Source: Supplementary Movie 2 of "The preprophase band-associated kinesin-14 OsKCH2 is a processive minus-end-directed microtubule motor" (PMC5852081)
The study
The authors purify pieces of OsKCH2, a plant kinesin with an actin-binding domain, from bacteria and test in vitro how they interact with microtubules. There are no cells in this movie.

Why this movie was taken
It is an ensemble gliding assay of GFP-OsKCH2(289-767), a truncated construct with the motor domain and its two flanking predicted coiled-coils, lacking the actin-binding domain and C terminus. Many motors are anchored to the coverslip by their His-tag through an anti-His antibody; microtubules are free in solution above them, with 1 mM ATP. Red is TMR-labelled, taxol-stabilised microtubules, polarity-marked: the brightly labelled end is the plus end, the dimmer part is the rest of the filament. The motors are not shown. Single panel, TIRF microscopy, room temperature. The printed clock runs from 00:00 to 10:00 min:sec over 121 frames (about 5 s apart). Scale bar 5 µm.

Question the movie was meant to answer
Do microtubules move over a surface coated with this motor, and if so, which end leads, and what does that say about the motor's direction?

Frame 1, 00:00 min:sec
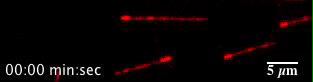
Surface-bound OsKCH2(289-767) motors hold the microtubules close to the coverslip, where TIRF can light them, and ATP is available for the motors to step. The motors are not shown, so their action has to be read from the filaments. Each motor head binds the microtubule lattice, hydrolyses ATP and exerts a directed force. Because the His-tag anchors the motor, the microtubule should slide opposite to the direction the motor walks. Minus-end-directed motors would therefore drive filaments with the plus end leading, and plus-end-directed motors with the minus end leading. Kinesin-14s studied elsewhere are mostly minus-end-directed, but the direction of this plant motor is what the assay tests. Taxol stabilises the lattice, so displacement of a whole filament should reflect transport rather than growth or shrinkage.

Four microtubules have a readable polarity, each with a TMR-rich plus-end segment and a dimmer remainder; the three lying fully in view are roughly 8 to 14 µm long. They are nearly straight. One points its plus end roughly opposite to the other three, a useful internal control: flow or stage drift would carry all four the same way, whereas motors should move each according to its own polarity. A single frame cannot yet show whether any are gliding.

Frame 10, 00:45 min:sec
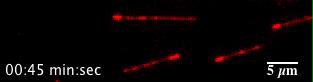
The anchored OsKCH2(289-767) motors are sliding the microtubules, and all four readable filaments travel with the TMR-rich plus end leading. The motors therefore step toward the minus end: fixed by their tags, they pull the lattice past themselves in the opposite direction. Each plus end advances about 1.2 to 1.5 µm in 45 s, roughly 25 to 35 nm/s, with gradual progress through the interval.

The oppositely oriented microtubule moves against the other three, which rules out flow or stage drift as the main cause. A short stretch of a fifth filament, lying steeply across the direction of the others beneath the clock, also slides along its own axis and has nearly left the field. Its plus end is out of view, so it adds a third direction of travel but says nothing about which end leads. Leading and trailing ends shift together, and brighter patches along the lattice travel with them, so whole filaments are being transported rather than growing at one end and shrinking at the other. They stay straight and follow their own axes, probably because several motors hold each one along its length. Such shared pulling does not show whether a single motor can step processively.

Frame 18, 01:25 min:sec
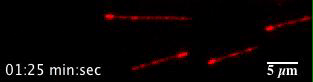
The OsKCH2(289-767) motors keep transporting all four microtubules plus end first, at nearly the same pace as before. Each TMR-rich end advances about 1.1 to 1.3 µm in 40 s, close to 30 nm/s, without an obvious pause or reversal. The two neighbouring filaments of opposite polarity move toward each other, narrowing the gap between their plus ends from roughly 5.5 to 3 µm. The same motor surface can thus drive both directions at once, with lattice polarity setting the course. The fifth, partly visible filament has slid out of the field by about 01:00.

Speed differs little between the longest filament fully in view, about 14 µm, and its neighbours of 8 to 10 µm, although longer ones can contact more motors. Their number therefore seems not to limit speed here; more probably, each motor's ATPase and stepping cycle does, with any drag from other bound heads. Kinesin-1 elsewhere glides microtubules at hundreds of nm/s, so this plant kinesin-14 is slow under these conditions.

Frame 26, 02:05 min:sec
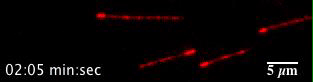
The OsKCH2(289-767) motors keep pulling every microtubule plus end first, with no clear pause or reversal. The TMR-rich ends advance about 1.2 to 1.4 µm in 40 s, roughly 29 to 35 nm/s, similar to before, suggesting that the motors remain active and ATP is not yet limiting.

The two neighbouring antiparallel filaments now have their plus ends nearly level, but on tracks about 2.5 µm apart. That spacing barely changed, so they are set to pass rather than collide. It is also far beyond the reach of a motor, so they are not pulling on each other; each is driven by the motors beneath it. The leading tips hold their headings, probably because new motors capture each stiff tip before thermal bending swings it far sideways.

The filament at the field edge shows more of its length only because it is gliding into view, not because it is growing.

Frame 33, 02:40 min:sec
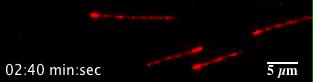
The OsKCH2(289-767) motors keep all four microtubules gliding plus end first, advancing each TMR-rich end about 1.0 to 1.2 µm in 35 s, or 28 to 35 nm/s. Progress is gradual, and both ends of each fully visible filament move together, so this is still transport of intact lattice.

The neighbouring antiparallel microtubules have now carried their plus ends past each other and lie side by side for about 2.5 µm. Neither slows, turns or is drawn closer; their spacing stays about 2.5 µm. This supports independent propulsion by separate groups of surface motors, and does not test whether OsKCH2 can crosslink or slide microtubules against each other.

At this pace, each filament has travelled about 5 µm since the start, some 600 tubulin-dimer repeats, without leaving the surface. Motors probably exchange along the lattice continually, with enough bound at any moment to retain it.

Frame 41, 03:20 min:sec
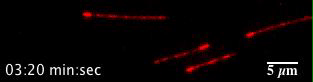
The anchored OsKCH2(289-767) motors continue minus-end-directed stepping, carrying all four microtubules plus end first by about 1.1 to 1.3 µm in 40 s, or 28 to 33 nm/s. The motion has no clear pause or reversal.

The neighbouring antiparallel microtubules now run side by side for about 5 µm, up from roughly 2.5 µm. That extra 2.5 µm matches the sum of their separate speeds, and they remain about 2.5 µm apart, so neither alters the other's motion. On the shorter of this pair, TMR-rich patches about 3.7 and 6.2 µm behind the plus end keep those distances while the tip advances, further evidence that intact lattice is being moved.

If each productive cycle shifts the lattice by one tubulin dimer, about 8 nm, this pace means roughly four such shifts per second. That is only a guide: in a team, speed also depends on stroke size and how long each head stays bound, so individual ATPase rates cannot be read from it.

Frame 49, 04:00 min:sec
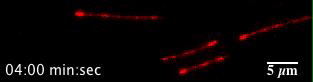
The surface-anchored OsKCH2(289-767) motors keep all four microtubules gliding plus end first, moving the TMR-rich ends about 1.2 to 1.4 µm in 40 s, or roughly 29 to 35 nm/s. No filament clearly stalls or reverses, and where both ends are in view they advance by similar amounts. After four minutes the pace is essentially unchanged, so there is no sign of ATP depletion or loss of working motors.

The antiparallel neighbours now overlap for about 7.5 µm, most of the shorter one's length, still roughly 2.5 µm apart and unaffected by each other.

The longer member of this pair now looks gently bent, its rear lying at a shallower angle than its front, and the filament at the field edge is slightly curved too. Microtubules are stiff, so motors holding several points along the lattice could maintain such curves, the body following a leading tip whose heading drifted slightly. The bends are small, and a loosely held tail is also possible.

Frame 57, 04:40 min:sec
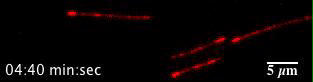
The surface-anchored OsKCH2(289-767) motors have brought two oppositely oriented microtubules almost plus end to plus end: the longer member of the neighbouring pair and the field-edge filament. The gap between their TMR-rich tips shrinks steadily from about 3.5 to 1 µm, matching the sum of their separate speeds. Neither tip slows or turns, so the motors beneath each continue working independently. The tips have not met, and their headings put them on tracks nearly 1 µm apart, so they seem more likely to pass than to collide.

All four filaments still glide plus end first, by roughly 1.2 to 1.6 µm in 40 s (30 to 40 nm/s), consistent with continued minus-end-directed stepping. The side-by-side antiparallel pair reaches its full overlap, the whole 8 µm of the shorter filament, at about 04:20. The shorter one's plus end then emerges about 1 µm beyond its neighbour's minus end, so the two have begun to part without being drawn together. The edge filament keeps its gentle curve while advancing, which fits a body held by motors at several points, though its rear lies out of view.

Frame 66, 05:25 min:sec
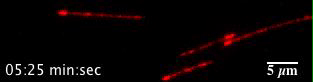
The surface-anchored OsKCH2(289-767) motors carry the two approaching microtubules past each other without a stall. Their TMR-rich plus ends draw level at about 04:55 and then overlap by about 2 µm on adjacent tracks, roughly 0.7 to 1 µm apart. Neither tip clearly slows or deflects. That gap far exceeds a motor's reach, so this is a near miss between independently driven filaments and does not test how they behave on contact.

All four microtubules still glide plus end first, by about 1.4 to 1.6 µm in 45 s (roughly 31 to 36 nm/s), as expected if minus-end-directed stepping continues unchanged. The older antiparallel pair is now separating: its overlap falls from about 7.5 to 4.5 µm, close to the sum of the two speeds. Leaving one another costs them no speed, further evidence that the surface motors alone move them.

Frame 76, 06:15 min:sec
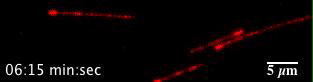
The surface-anchored OsKCH2(289-767) motors keep the two recently met antiparallel microtubules sliding past each other. The overlap between their TMR-rich plus ends grows steadily from nearly 2 to about 5 µm, close to the sum of their separate advances. The two lattices stay resolved, roughly 0.7 to 0.9 µm apart, and neither zippers onto the other nor slows, so the motors beneath each still work independently.

All four filaments glide plus end first by about 1.4 to 1.7 µm in 50 s, or 28 to 34 nm/s. After more than six minutes, this matches the early pace, so minus-end-directed stepping continues without sign of fatigue.

The field-edge filament slides along almost the same gentle curve it occupied before, which fits bound motors guiding the body along the path its tip took. The lower microtubule's plus end is reaching the field boundary while its rear keeps advancing, so its shorter visible length means it is leaving, not depolymerising.

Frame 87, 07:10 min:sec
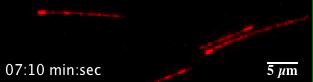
The surface-anchored OsKCH2(289-767) motors go on stepping toward the minus end, sliding each microtubule by about 1.7 to 1.9 µm in 55 s (31 to 35 nm/s), with no stall or reversal. The three plus ends still in view lead. The lower microtubule's plus end has left the field, but its rear and a TMR-rich patch advance together at the usual pace.

The close antiparallel pair now overlaps along nearly all of the shorter filament, about 9 µm compared with roughly 5 µm before. Growth of that overlap matches the two separate speeds, and the lattices remain just under 1 µm apart, so lying so close over the same motor bed neither slows nor zippers them.

The edge filament's dim minus end has come into view since about 06:50, making it about 17 µm long, longer than the 14 µm isolated one. It travels no faster than its 9 µm neighbour, strengthening the inference that motor number does not set speed here.

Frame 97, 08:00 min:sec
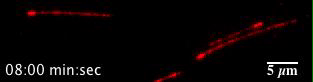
The surface-anchored OsKCH2(289-767) motors keep stepping toward the minus end, so the three plus ends in view still lead, advancing about 1.4 to 1.8 µm in 50 s (28 to 35 nm/s), gradually and without a stall. After eight minutes the pace has barely changed.

The dim minus end of the field-edge filament is now clearly inside the field and moves inward as its plus end advances. Its length stays about 17 µm within the uncertainty of the faint tail, so this longest microtubule is also being transported rather than growing. Its tail follows the curve its front took: where the body crosses a given place, it stays within about 0.15 µm of the tip's earlier track, as expected if motors along the body hold it to that path.

Its TMR-rich tip passed its shorter antiparallel neighbour's minus end at about 07:20 and now runs on alone by about 2.5 µm. The tip neither speeds up nor turns on clearing it, and the pair stays just under 1 µm apart, again fitting independent propulsion from the surface.

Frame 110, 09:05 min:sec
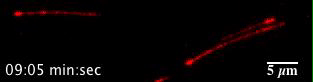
The surface-anchored OsKCH2(289-767) motors keep sliding all four microtubules by about 1.9 to 2.2 µm in 65 s (29 to 34 nm/s), plus end first wherever that end is visible. At this pace each filament has travelled roughly 17 µm since the start, about the length of the longest and well beyond that of the others. They must therefore be passing onto new sets of motors and releasing old ones, and the unchanged speed suggests few dead, tightly bound heads acting as brakes.

The longest microtubule's plus end now runs about 6.5 µm beyond its antiparallel neighbour's minus end. Its own tail trails in step, so its length holds near 17 µm. The pair lies slightly closer around the neighbour's faint minus end, about 0.85 µm compared with 1 µm near its plus end, but the two stay resolved and neither slows, so this is not bundling.

The isolated microtubule has become gently arched as its tip dips, bowed the opposite way from the slight curve it had at 03:20 to 04:00. Its TMR-rich patch stays about 4 µm behind that tip. A bend that changes sign is hard to attribute to a fixed in-plane shape of the lattice; the filament is probably flexing as it follows small drifts in its tip's heading.

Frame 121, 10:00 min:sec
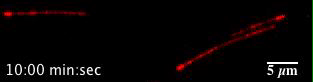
The surface-anchored OsKCH2(289-767) motors are still stepping toward the minus end as the movie closes, gliding the three microtubules in view plus end first by about 1.6 to 1.9 µm in 55 s (29 to 34 nm/s). The lower microtubule's rear slides out of the field at its usual pace, so it has left rather than depolymerised.

The neighbour's TMR-rich plus end draws level with the longest filament's minus end and then passes it, shortening their overlap from about 9 to 7.5 µm. The pair stays resolved throughout, 0.85 to 1.1 µm apart along the overlap, so they part without ever having bundled.

Over ten minutes each filament has kept a nearly constant speed, the plus end leading whichever way it pointed. Teams of this truncated motor are therefore minus-end-directed, and need neither the actin-binding domain nor the C terminus to move microtubules. Whether one OsKCH2 can walk alone needs a single-molecule assay.

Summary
Many OsKCH2(289-767) motors, anchored by their His-tags, bind passing microtubules and use ATP to step along the lattice. Since the motors cannot move, the microtubule slides the opposite way. All four readable microtubules were already gliding by 00:45 and kept going as long as they remained in view. The TMR-rich ends travelled at roughly 30 to 33 nm/s, about 18 to 20 µm over ten minutes for the three followed throughout, without obvious stalls or reversals.

The leading and trailing ends and the TMR-rich patches moved together, so intact lattice was transported rather than growing or shrinking. Three microtubules moved one way and the fourth moved the opposite way. The fourth passed one neighbour about 2.5 µm away from about 02:05, and the longest filament at just under 1 µm from about 04:55, with no clear change of speed. A fifth, seen only as a short stretch without readable polarity, slid out across the direction of the others by about 01:00. By 07:10 the lower microtubule's plus end had left the field, and by 10:00 the whole filament had gone, while the longest one had come fully into view.

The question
Yes, this movie answers it clearly. Microtubules move over the motor-coated surface, and the brightly labelled plus end leads on every one whose leading end is visible. The anchored motors must therefore step toward the minus end. Comparing 00:00, 02:05 and 04:40 shows this for all four filaments; 07:10 and 10:00 confirm it for three. The oppositely oriented filament moves the other way yet still plus end first, which excludes flow or drift. The limits are a sample of four filaments, no motor-free or ATP-free control here, and motors acting in teams. The movie cannot show whether a single motor is processive: in the same study the shorter OsKCH2(289-720) also glides microtubules plus end first, although its single molecules are described as nonprocessive. Nor need single motors share the team's direction. The fungal kinesin-14 KlpA is minus-end-directed in gliding but walks alone toward the plus end, although it needs its microtubule-binding tail to do so [PMC5216134].

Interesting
1. Speed hardly differs between filaments of about 8 to 9 µm (32 to 33 nm/s) and one of about 17 µm (30 nm/s); if anything, the longest is slowest. The motors' own cycle, rather than their number, probably limits speed. I am moderately confident, with only four filaments. Varying motor density and ATP concentration, and measuring many lengths, would test it.

2. The longest microtubule keeps a gentle curve while gliding (04:40 to 10:00), its body staying within about 0.15 µm of its tip's path. In simulations of gliding over kinesin, microtubules likewise follow their leading tips, and in theory each motor that catches the tip freezes its thermal bend into the path [PMC8866476]. A uniformly pre-bent lattice could also slide along its own arc, but the isolated filament's bend reversed between about 04:00 and 09:05, which argues against a fixed in-plane shape there. I am fairly confident of the path-following and moderately confident of its cause. Lower motor density should make the paths wander more.

3. No followed microtubule visibly detached, although each of the three tracked throughout travelled further than its own length. Enough motors must stay bound while others release, perhaps because heads remain attached for much of each cycle or simply because motors are dense. I am sure of the retention but not the cause. Dilution and landing-rate assays, with single-molecule dwell times, would separate these.

